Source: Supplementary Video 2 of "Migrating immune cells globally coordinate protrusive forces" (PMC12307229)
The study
The authors film mouse dendritic cells (matured from immortalized blood progenitor cells) migrating in spaces of defined geometry, and ask how the cells arrange their organelles and actin when space is tight.

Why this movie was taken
It compares cells under different kinds of confinement. After a title card, the first part shows epifluorescence movies of cells in PDMS microchannels with a narrow 1.7 µm constriction at the entrance, with the chemokine CCL19 on the opposite side. EB3-mCherry (red) marks microtubule plus ends and is used to locate the microtubule-organizing center (MTOC); LifeAct-eGFP (black) reports actin; Hoechst (blue) marks the nucleus. The methods give one image every 60 s for channels. The second part shows LifeAct-eGFP cells (actin, black on grey) between two surfaces 8 µm apart (top) or 4 µm apart (bottom), with CCL19 in the medium; spinning-disc confocal, about 30 s per image according to the methods. Clock in minutes and 20 µm scale bars are printed in this part.

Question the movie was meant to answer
Where are the MTOC, nucleus and actin in cells passing a constriction, and does the actin distribution depend on the height of the space?

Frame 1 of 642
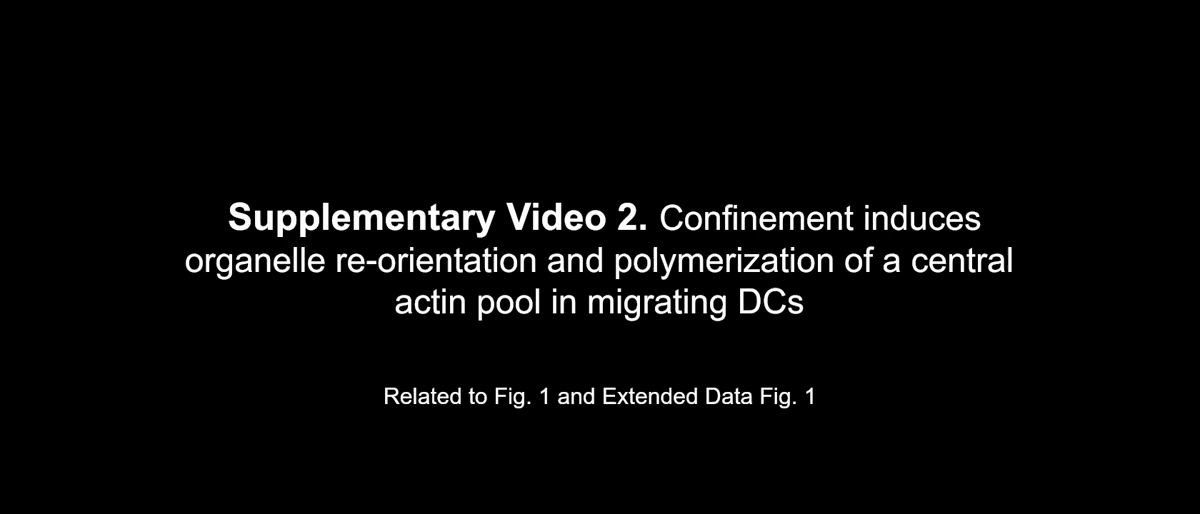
Mature dendritic cells carry antigen from tissues to lymph nodes, following CCL19 through the receptor CCR7 and squeezing through gaps often narrower than their own nucleus. From other work, they move in an amoeboid way with little need for adhesion: actin polymerizes at the leading front, actomyosin contracts the rear, and microtubules radiating from the MTOC help keep the cell coherent. The nucleus is the largest and stiffest part, so a 1.7 µm constriction should force the cell to deform it, and the order in which nucleus and MTOC pass becomes a real mechanical choice. Actin could help at the front, by pulling the cell forward, or around the cell body, by pushing outward against the walls to make room.

The experiment tests this in two ways. EB3, LifeAct and Hoechst will show MTOC, actin and nucleus as cells enter the constriction, and LifeAct alone will show whether actin is distributed differently under 8 µm and 4 µm ceilings.

No cell is visible yet, since this frame is only a title card. It announces the authors' conclusion, that confinement reorients organelles and induces a central actin pool, which remains a claim to check against the cells themselves.

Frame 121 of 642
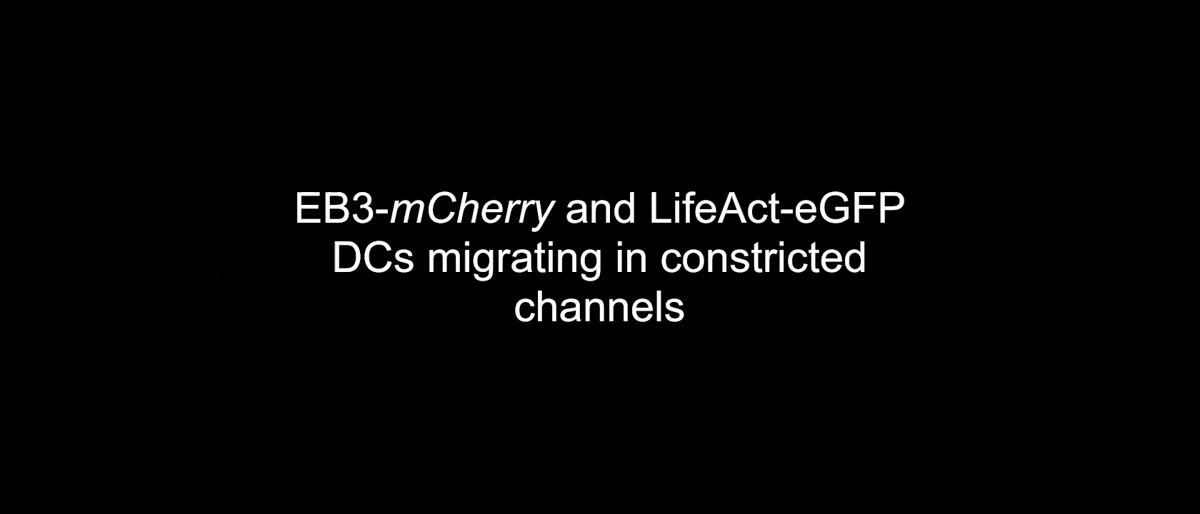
The dendritic cells have not yet appeared: this frame is a second title card introducing the constricted channels, so it adds no evidence about the MTOC, nucleus or actin.

The reporters set what the coming cells can show. EB3 rides on growing microtubule tips, and because many microtubules start growing at the MTOC, their tips crowd there and should mark it as a compact focus. In other cells these tips move several micrometres per minute, so one image a minute can locate the MTOC but cannot follow individual microtubules. LifeAct binds actin filaments, so a local rise could mean new polymerization, but also filaments carried in or a thicker part of the cell. A central actin pool would be most convincing if it appeared as the cell body enters the constriction and faded after release.

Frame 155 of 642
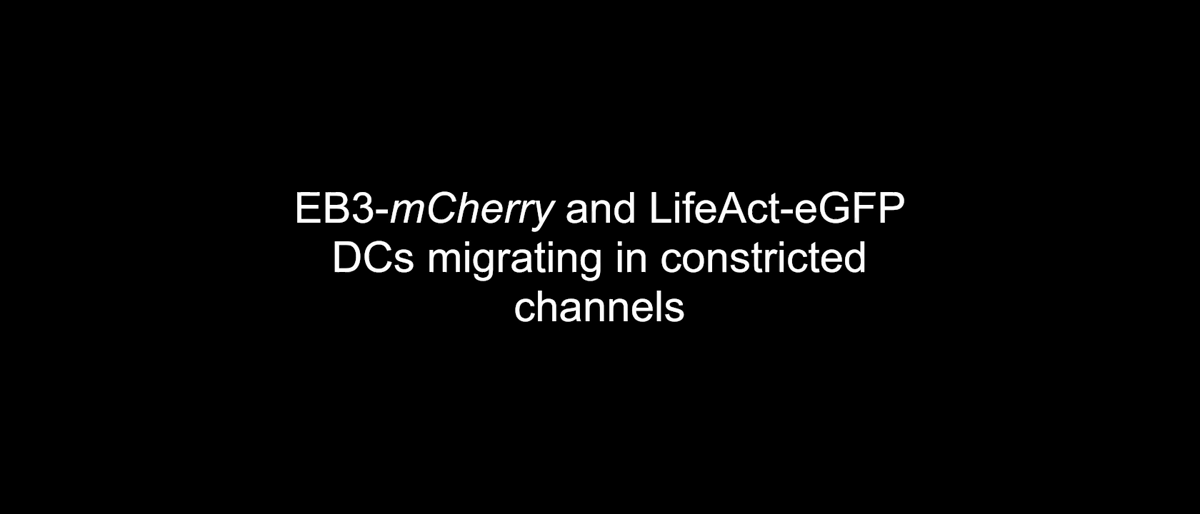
The dendritic cells are still not in view: the same title card stays up, so this interval says nothing about how the MTOC, nucleus or actin behave, and the unchanged picture should not be read as a pause in migration.

The open question for the first cells is which organelle leads. From other work, leukocytes moving through branched paths often carry the nucleus ahead of the MTOC, probably using it as a gauge of pore size, whereas many mesenchymal cells keep the MTOC in front. If a tight space changes that order, the EB3 focus should shift relative to the Hoechst-stained nucleus while the cell is at the constriction. A cell that already had its MTOC in front before touching the constriction would argue against reorientation by confinement, so the arrangement before entry matters as much as the one during passage.

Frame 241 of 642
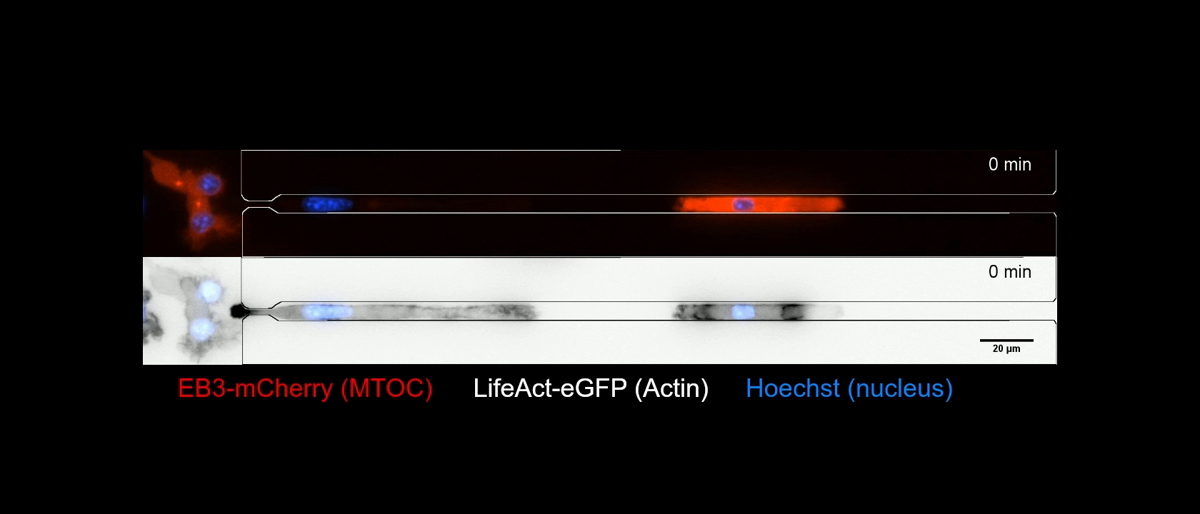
Dendritic cells are now visible at three stages of the path: outside the channel, leaving the constriction and well inside. Because the clock reads 0 min, this is a starting arrangement, not yet movement. Outside, the nuclei are round and compact EB3 foci lie beside them, probably MTOCs, though without a known direction of travel neither organelle can be called leading.

Just past the constriction, a nucleus is stretched to roughly 19 µm, about twice the diameter of those outside, as expected if the channel walls squeeze it. Actin extends far ahead of it, while a dense actin knot sits at the entrance, probably this cell's contractile rear still being pulled through, although a second cell waiting there is possible. Its EB3 is faint but gathers in a small focus about 8 µm ahead of the nucleus, probably the MTOC. Here the MTOC therefore leads, although how this cell entered was not filmed.

The cell farther along concentrates actin at its rear and in a band along both walls ahead of its nucleus, leaving its presumed front actin-poor. That hints at a central pool, but its bright, diffuse EB3 hides any MTOC focus.

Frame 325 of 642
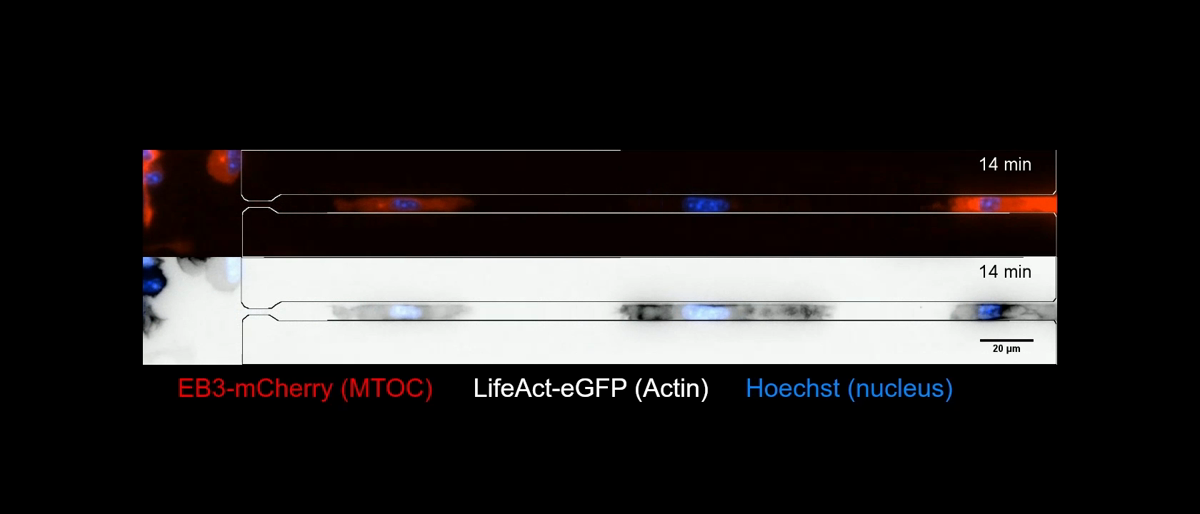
The dendritic cells all migrate toward the CCL19 side, and a third squeezes in with its MTOC first, then reverses the order of its organelles. Its EB3 focus turns toward the constriction at 5 min, sits at the mouth at 6 min and is inside at 7 min, while the nucleus is still outside. The nucleus is in the constriction at 9 min and through by 11 min, followed by an actin-rich rear. From 12 min a compact EB3 focus trails the nucleus by about 5 µm, so the nucleus probably overtook the MTOC between 9 and 12 min, once the channel widened. LifeAct stays weak ahead of this nucleus, so no strong pool accompanied the passage.

The second cell's actin knot moved into the channel with it, confirming it as that cell's rear. Its nucleus advances about 10 µm/min and stays elongated, with its faint EB3 focus remaining just ahead, so organelle order in the channel differs between cells.

In the lead cell (about 6.5 µm/min), actin dims ahead of the nucleus at 1-2 min, then builds into a strong wall-lining pool there from 4 to 11 min, while the front stays actin-poor. This pool therefore does not require the constriction at that moment; channel walls may suffice, perhaps with actin pushing outward, though force is not measured.

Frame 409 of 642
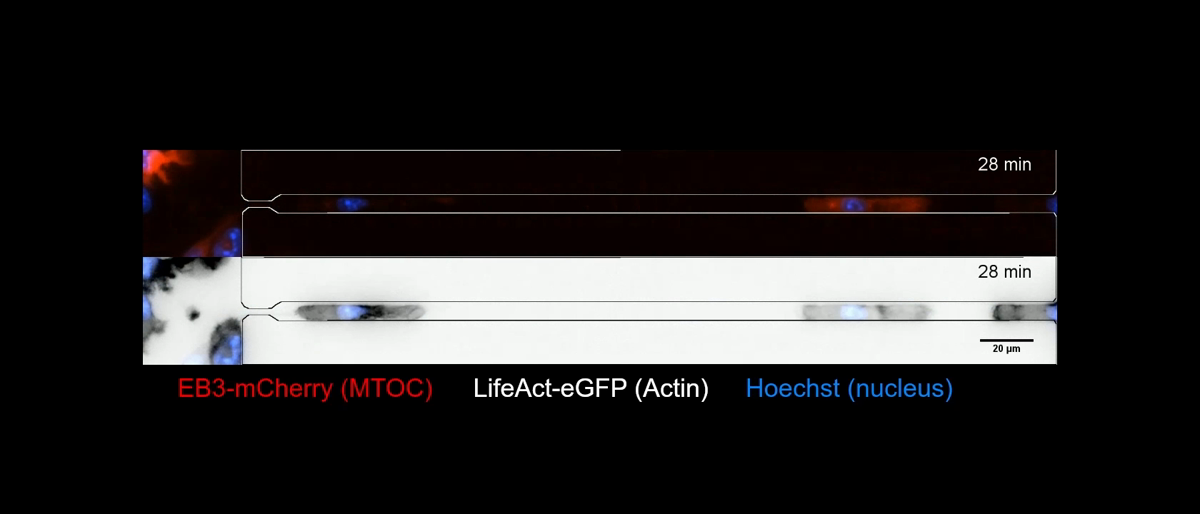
The dendritic cell that enters now gives the clearest case of a central actin pool. At 21 min, still outside, it already has ruffled, actin-rich cytoplasm on the side facing the constriction. At 25 min its nucleus tapers into the mouth while LifeAct becomes most intense in the cytoplasm squeezed just ahead, with a paler tip in the wider channel. At 26-27 min the nucleus is drawn out through the constriction, actin lies around as well as ahead of it, and the actin-rich front almost stalls (about 2 µm/min). The actin probably pushes outward to make room for the nucleus; in other dendritic cells Arp2/3-built actin around the nucleus aids passage (PMC4796365). Forward pulling is also possible.

By 28 min the nucleus is through, about 40 µm along, and actin still lies ahead of it between a paler front and rear. Every cell in the channel jumps about 40 µm in that last printed minute, so several minutes were probably left out and the release itself is unseen. The pool has still outlasted the constriction.

This cell's faint EB3 focus lies behind or beside its nucleus before entry, outside the mouth at 27 min and behind the nucleus at 28 min: here the nucleus leads.

The third cell advances about 10 µm/min up to 27 min, with weak actin ahead of its nucleus, while the second keeps dense actin at its rear, so the pool varies between cells.

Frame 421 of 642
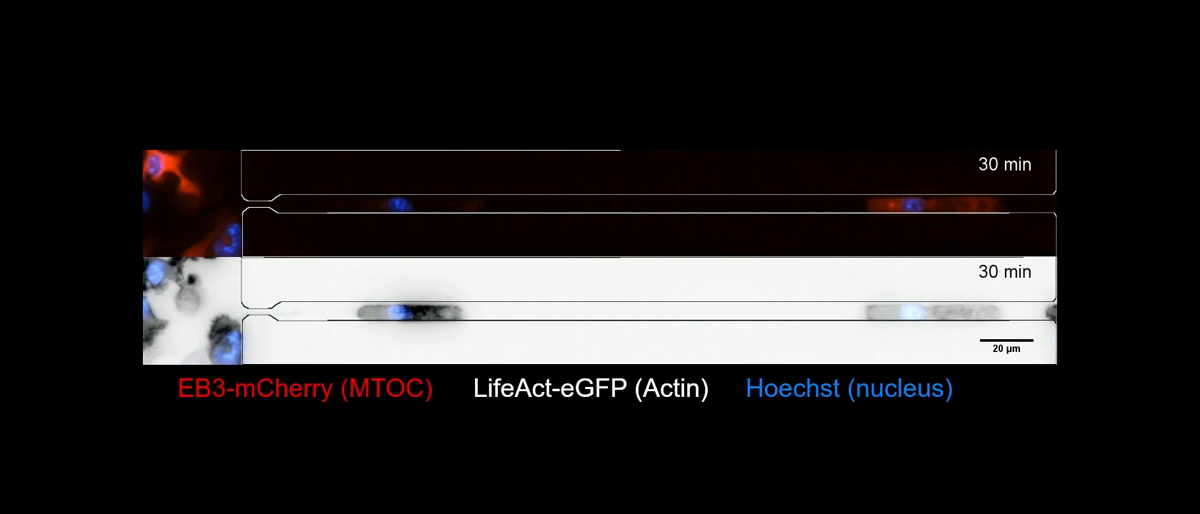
The newest dendritic cell is strengthening its central actin pool well after the constriction, so entry cannot be its only trigger. At 28 min LifeAct is densest just ahead of the nucleus with a paler tip; by 30 min intense actin fills most of the cytoplasm ahead, while the rear is paler. The pool is thus becoming front-biased here, and the label alone cannot separate outward pushing from forward protrusion.

The cell also shortens by about 8 µm, from roughly 50 µm: its rear keeps advancing at 10-13 µm/min, but its front slows from roughly 10 to 6 µm/min and its nucleus from 12 to 6 µm/min. Rear contraction is probably catching up, and compaction may contribute to the actin rise.

The third cell does the reverse, lengthening slightly at about 11 µm/min as its anterior actin weakens, so fast movement does not require a strong pool. In both cells an EB3 focus trails the nucleus, so the nucleus leads in the wide channel in each, although the third cell had brought its MTOC to the constriction first.

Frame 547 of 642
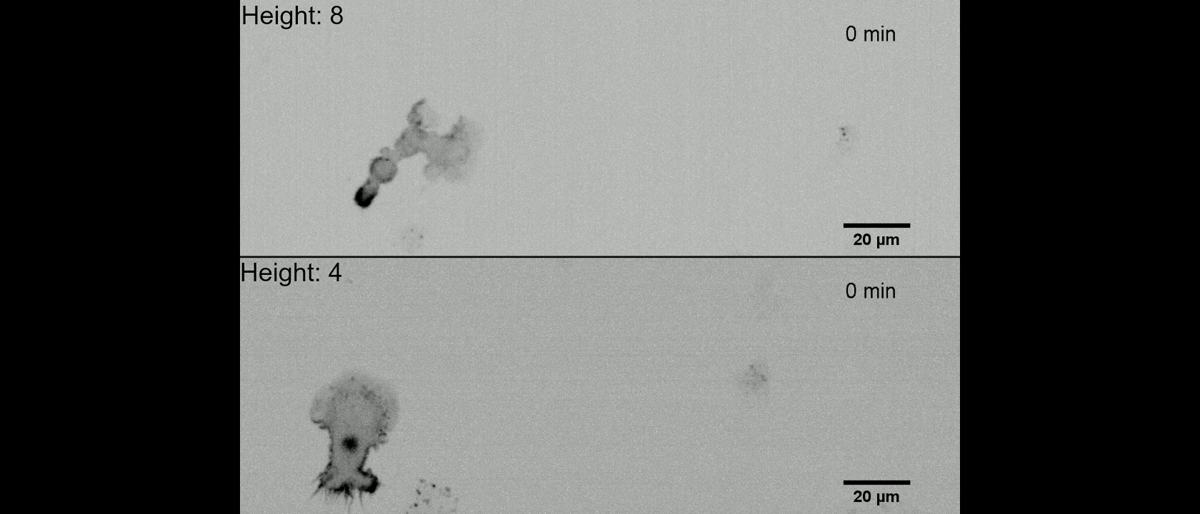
The dendritic cells are now squeezed only between a floor and ceiling, free to spread sideways, and the two heights start with different actin arrangements. Under 4 µm, the cell flattens into a broad, pale lamella, with a compact actin focus about 4-5 µm across in its cell body and more actin at the opposite, spiky end, probably a rear with retraction fibres. Under 8 µm, the cell is a beaded chain of rounded lobes with thin, veil-like protrusions. Its actin is densest at one tip, probably its contractile rear, with no comparable central focus.

This fits a central pool that low height can induce without side walls or a constriction, perhaps pushing against floor and ceiling. But this is one cell per height at 0 min: polarity is inferred from shape, the nucleus and MTOC are unlabelled, and a confocal section could miss actin elsewhere in the taller cell. Whether the focus persists as the cell moves is the next test.

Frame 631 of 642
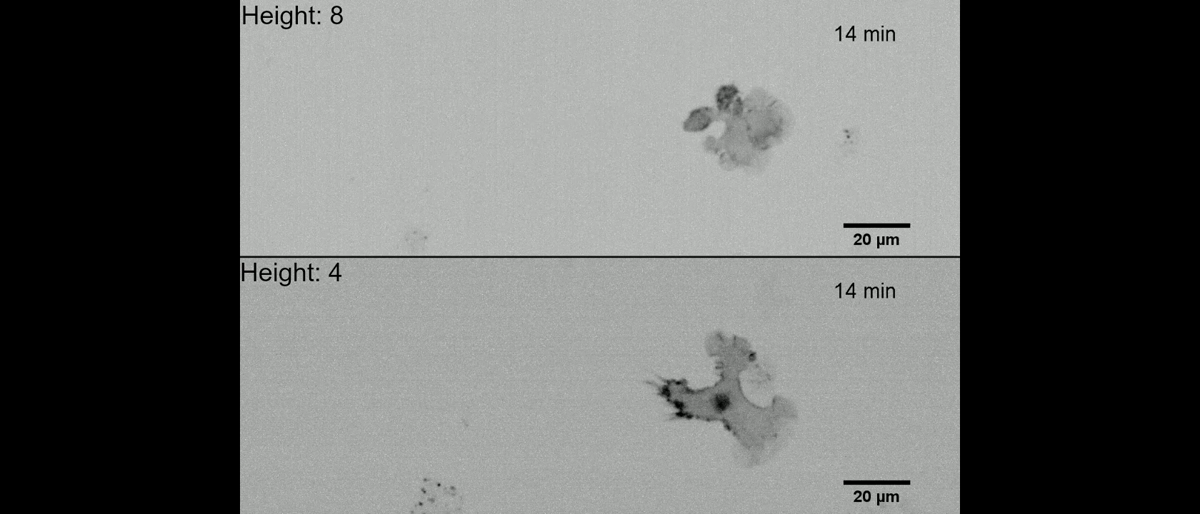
The dendritic cell under 4 µm carries its central actin focus along as it migrates. At each minute the focus lies in the cell body, at times where lamellar lobes meet, while the cell travels roughly 145 µm (about 10 µm/min) and turns repeatedly. Its place is stable but its strength is not: it fades to about half at 8 min and to about a third at 13 min, regaining its strength within a minute each time. Probably it is continually rebuilt by actin turnover, perhaps pushing against floor and ceiling, rather than being a fixed structure, although movement out of the confocal section could also dim it.

The cell turns by choosing between lobes: at 7 min two extend in opposite directions, then one spreads as the new front while the other shrinks with dense actin by 9 min, probably contracting. By 14 min it has branched again. Its spiky end trails, confirming it as the rear.

The 8 µm cell advances about 7 µm/min with ruffling veils ahead. Its actin-dense tip also trails and pales after 4 min. At 13 min its front splits into several lobes, and by 14 min one beside the trailing knob has rounded up and gained actin, probably a losing protrusion being withdrawn. No comparable lasting central focus forms. This supports height dependence, but with one cell per height and the nucleus unlabelled.

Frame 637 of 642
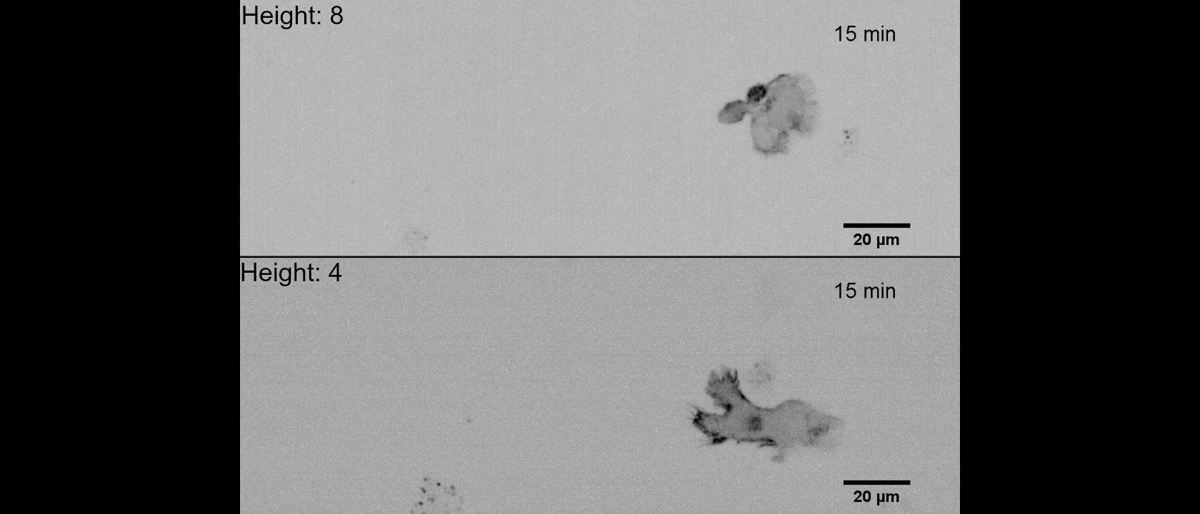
The dendritic cell under 4 µm resolves its branching by committing to one front. The lobe on its leading side spreads forward about 12-14 µm in roughly a minute, while the competing side lobe pulls back about 10 µm, gaining actin-rich folds and spikes that make it resemble a second rear. Actomyosin contraction probably drives this retraction, though myosin is unlabelled. The original rear advances by a similar distance, so the whole cell is carried forward.

The central actin focus travels about 12 µm with the cell body but becomes paler, as it did twice before without being lost. The pool is therefore persistent in position yet variable in strength. Partial disassembly or a shift out of the confocal section could explain this.

Under 8 µm, the cell also advances with a broad, pale front. The side lobe it was withdrawing shrinks further and becomes its most actin-dense part, while the knob that has trailed throughout stays pale. The dense actin lies in a retracting protrusion beside the cell body, rather than within it, which suggests contraction rather than a comparable central pool.

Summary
Dendritic cells migrating toward CCL19 must deform a stiff nucleus while keeping front and rear connected. In channels (printed clock 0-30 min, with several minutes probably left out at 27-28 min), nuclei elongated and passed the 1.7 µm constriction, followed by actin-rich rears. One cell brought its MTOC into the constriction at 6-7 min ahead of its nucleus, which was through by 11 min and lay ahead of the MTOC from 12 min. Another tapered its nucleus into the mouth at 25 min with LifeAct densest just ahead of it, nearly stalled at the front while the nucleus was squeezed, and was through by 28 min. Its actin then strengthened until 30 min as the cell shortened and slowed. A lead cell built a similar wall-lining pool at 4-11 min, well past the constriction.

Between flat surfaces (0-15 min), the 4 µm cell carried an actin focus in its cell body while turning, branching and retracting losing lobes; the focus faded at 8, 13 and 15 min and recovered the first two times. The 8 µm cell moved as rounded lobes with veil-like protrusions, its densest actin first at the trailing tip and at the end in a withdrawn side lobe. Actin probably pushes outward centrally to make room, while contraction brings up the rear, but neither force was measured.

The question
Partly answered. Actin is clearest: at the constriction (25 min, before frame 409) and afterwards (frame 409), a pool lies ahead of the nucleus, behind a paler tip, and partly around the nucleus while it is squeezed. Its strength varies, and the third cell passed with little. Organelle order also varies. The third cell went MTOC first at the constriction and nucleus first afterwards, so the order can change within one cell. The second kept a faint EB3 focus ahead of its nucleus along the channel (0-27 min). The newest kept it behind before, during and after entry. The lead cell's EB3 is too diffuse. Reorientation at a tight gap is therefore visible in one cell but is not universal here. Actin does differ with height: a central focus at 4 µm, none comparable at 8 µm (frames 547, 631, 637). With one cell per height and the nucleus unlabelled, this supports height dependence without establishing it.

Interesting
1. The MTOC led one nucleus into the constriction and was then overtaken in the wider channel, while the newest cell led with its nucleus. Local tightness may set the order, or the cells may simply keep the order they had as they turned into the mouth. I am confident of the reversal, not its cause. Tracking many cells from well before entry, with several constriction widths, would separate these.

2. The central pool outlasts the constriction, and one cell builds it in the straight channel. A strong pool went with slower movement: the newest cell slowed as its actin rose, while the third cell kept about 10-12 µm/min with little. Pushing on walls may compete with forward protrusion for actin, or compaction may concentrate the label. Confidence in the link to speed is low with so few cells. Speed could be correlated with LifeAct normalized to a cytoplasmic volume marker, then compared after inhibiting Arp2/3.

3. Under 4 µm, the focus sits in the cell body near where lobes meet, fades and recovers, and losing lobes become actin-rich as they retract. The focus may mark the MTOC or nucleus; in the authors' companion movies under agarose, a similar focus lies against the nucleus. Local contraction may decide between fronts. The retraction is clear; the mechanism is a guess. Labelling MTOC, nucleus and myosin, then depolymerizing microtubules, would test it.

